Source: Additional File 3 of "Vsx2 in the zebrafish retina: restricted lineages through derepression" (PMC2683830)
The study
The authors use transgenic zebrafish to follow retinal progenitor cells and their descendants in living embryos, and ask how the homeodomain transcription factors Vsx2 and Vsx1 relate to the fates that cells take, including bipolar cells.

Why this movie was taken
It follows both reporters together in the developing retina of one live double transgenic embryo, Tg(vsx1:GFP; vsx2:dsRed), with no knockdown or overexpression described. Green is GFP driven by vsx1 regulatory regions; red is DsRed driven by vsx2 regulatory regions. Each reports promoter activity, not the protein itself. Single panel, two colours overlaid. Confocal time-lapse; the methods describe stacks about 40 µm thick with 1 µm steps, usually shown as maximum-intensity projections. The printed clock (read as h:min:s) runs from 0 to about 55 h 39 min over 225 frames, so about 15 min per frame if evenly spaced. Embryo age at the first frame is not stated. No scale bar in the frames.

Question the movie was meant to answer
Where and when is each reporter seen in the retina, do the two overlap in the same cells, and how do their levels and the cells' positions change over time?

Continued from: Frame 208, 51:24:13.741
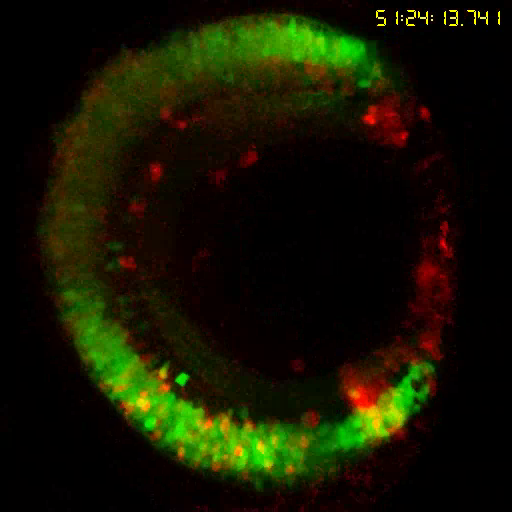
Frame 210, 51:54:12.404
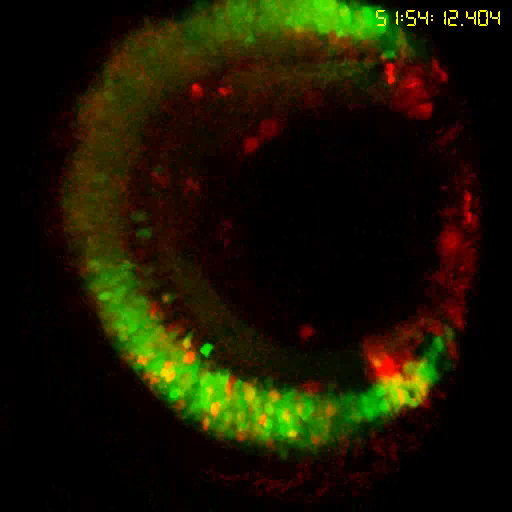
The mobile DsRed-positive cells keep crawling through a bipolar layer that holds still. Near one margin, the rounded body at the palisade's inner face moves in two successive steps away from that margin and flattens against the bipolar somata. This gradual, one-way shift with spreading fits a microglial cell gliding along the layer border. In the dim sector, the body beside the two small GFP-positive profiles is gone within 15 minutes. A similar one appears farther along the amacrine zone, then it too is lost, leaving a small mixed-signal profile nearby. Both GFP-positive profiles and the teardrop and angular somata remain, so no neuron is visibly removed.

The eye shifts abruptly in the last 15 minutes, probably with some depth change. GFP at the margin dims and the dark gap it ringed disappears while another opens among mixed-signal cells, so my suggestion of a single unlabelled cell there now looks weak. Brighter radial DsRed profiles in the palisade could also reflect depth rather than new vsx2 promoter activity.

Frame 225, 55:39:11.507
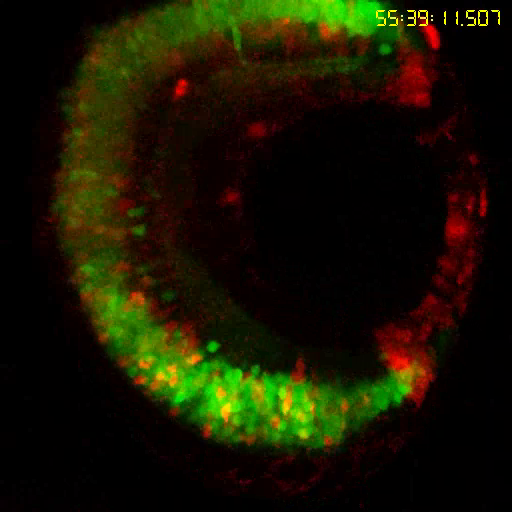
The retina keeps its layers while bipolar wiring becomes clearer and the margin shows a progenitor-to-neuron order. In the flank opposite the mixed-signal wedge, a radial vsx1:GFP process grows clearer from about 53 h and by the end crosses the amacrine zone to the plexiform arc, probably as a bipolar axon. Parallel GFP lines there strengthen the case for sublayers.

Near the other margin, GFP cells beyond the DsRed wedge fade over hours, while DsRed reaches the outer face. That leaves DsRed-rich cells peripheral, then mixed, then GFP-rich cells, as expected next to a ciliary marginal zone. Slow depth drift explains the fading better than fate reversal, and could also explain the extra DsRed profiles at the bipolar layer's inner face. One such profile keeps its place but extends basally late, so it could be Müller glia or a paused microglial cell.

The angular soma persists, but the teardrop soma can no longer be distinguished among DsRed-rich neighbours; its loss is not established. DsRed-positive somata remain among the GFP cells of the bipolar layer. From other work vsx1 and vsx2 mark complementary bipolar subsets (PMC10212559), so these may be neighbours overlapping in projection rather than cells with both promoters active.

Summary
Retinal progenitors with active vsx2 reporter filled the wall at 0 h, when vsx1:GFP already marked radial cells in one sector. By 4 h, strong GFP had appeared along both flanks; by 6 h 24 min, these cells formed a palisade, the future bipolar layer. DsRed faded across much of the wall as GFP rose. From about 4 h 30 min, the vsx1 cells probably sent axons inward. Their endings appeared to align into a continuous arc, the nascent inner plexiform layer, between 8 and 12 h. The founding sector dimmed in both reporters after about 2 h 30 min and by 21 h showed the same layers faintly, so its dimness probably reflects imaging rather than delay. By then a thin outer line beside flattened, unlabelled, probably horizontal cells suggested the outer plexiform layer. After about 25 h, layers changed little while DsRed-positive somata grew distinct among GFP-only neighbours. By 55 h, DsRed was strongest at the margins, with GFP-rich cells more central, as expected beside a ciliary marginal zone. Abrupt detection or depth changes (GFP at 7 h 09 min, DsRed at 38 h 24 min) limit intensity comparisons.

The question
The movie answers this partly. It shows where and when each reporter is seen: vsx2:DsRed is broad at 0 h, then reduced, and later concentrated at the margins and in scattered cells; vsx1:GFP goes from scattered cells (0 h) to a layer (9 h 39 min, 21 h 24 min). Mixed signal appears at every stage. Early on it probably means inherited DsRed in cells switching on vsx1. Late on, DsRed-positive somata sit among GFP cells with no matching rise or fall in GFP, so the projection cannot separate co-expression from neighbours overlapping in depth. Other work reports vsx1 and vsx2 in complementary bipolar subsets, with vsx2 also in Müller cells (PMC10212559), and the study's transplant movie reports bright vsx2:DsRed bipolar cells arising from vsx1:GFP-negative progenitors. Most bipolar-layer cells appear to follow a DsRed-to-GFP course, but no single cell was traced through it.

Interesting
1. DsRed-positive somata emerge from a nearly GFP-only palisade. Their contrast rises gradually from about 21 h to 38 h and they keep their places; the brighter look afterwards is mostly a one-frame DsRed jump. Simple loss of inherited DsRed predicts fading, so a late vsx2 bipolar population, joining or intermixed with vsx1 cells, is the best reading, with Müller glia possible at the inner face. Moderate confidence. Test with single-plane imaging, a destabilised vsx2 reporter, and bipolar and Müller markers.

2. Teardrop or rounded vsx1-positive somata sit among the probable amacrine cells, some for many hours. They could be displaced bipolar cells, a distinct subtype or misplaced neurons. Their position is fairly certain; their identity is not. Sparse labelling would show their axons and dendrites, and antibodies against bipolar and amacrine markers their type.

3. DsRed-rich bodies change shape and place along the lens border and among neurons. One crosses the plexiform arc from the lens side at about 32 h, and others seem to enclose displaced vsx1-positive somata for 15 to 30 min or more, which then reappear intact. They may be microglia carrying ingested DsRed: in other zebrafish, microglial precursors move from around the lens into the retina (PMC8651297). Some stationary ones could be Müller glia. Movement is clear; identity is tentative, and wrapping cannot be told from overlap. Add an mpeg1 reporter, image every minute, and remove macrophages by blocking irf8.

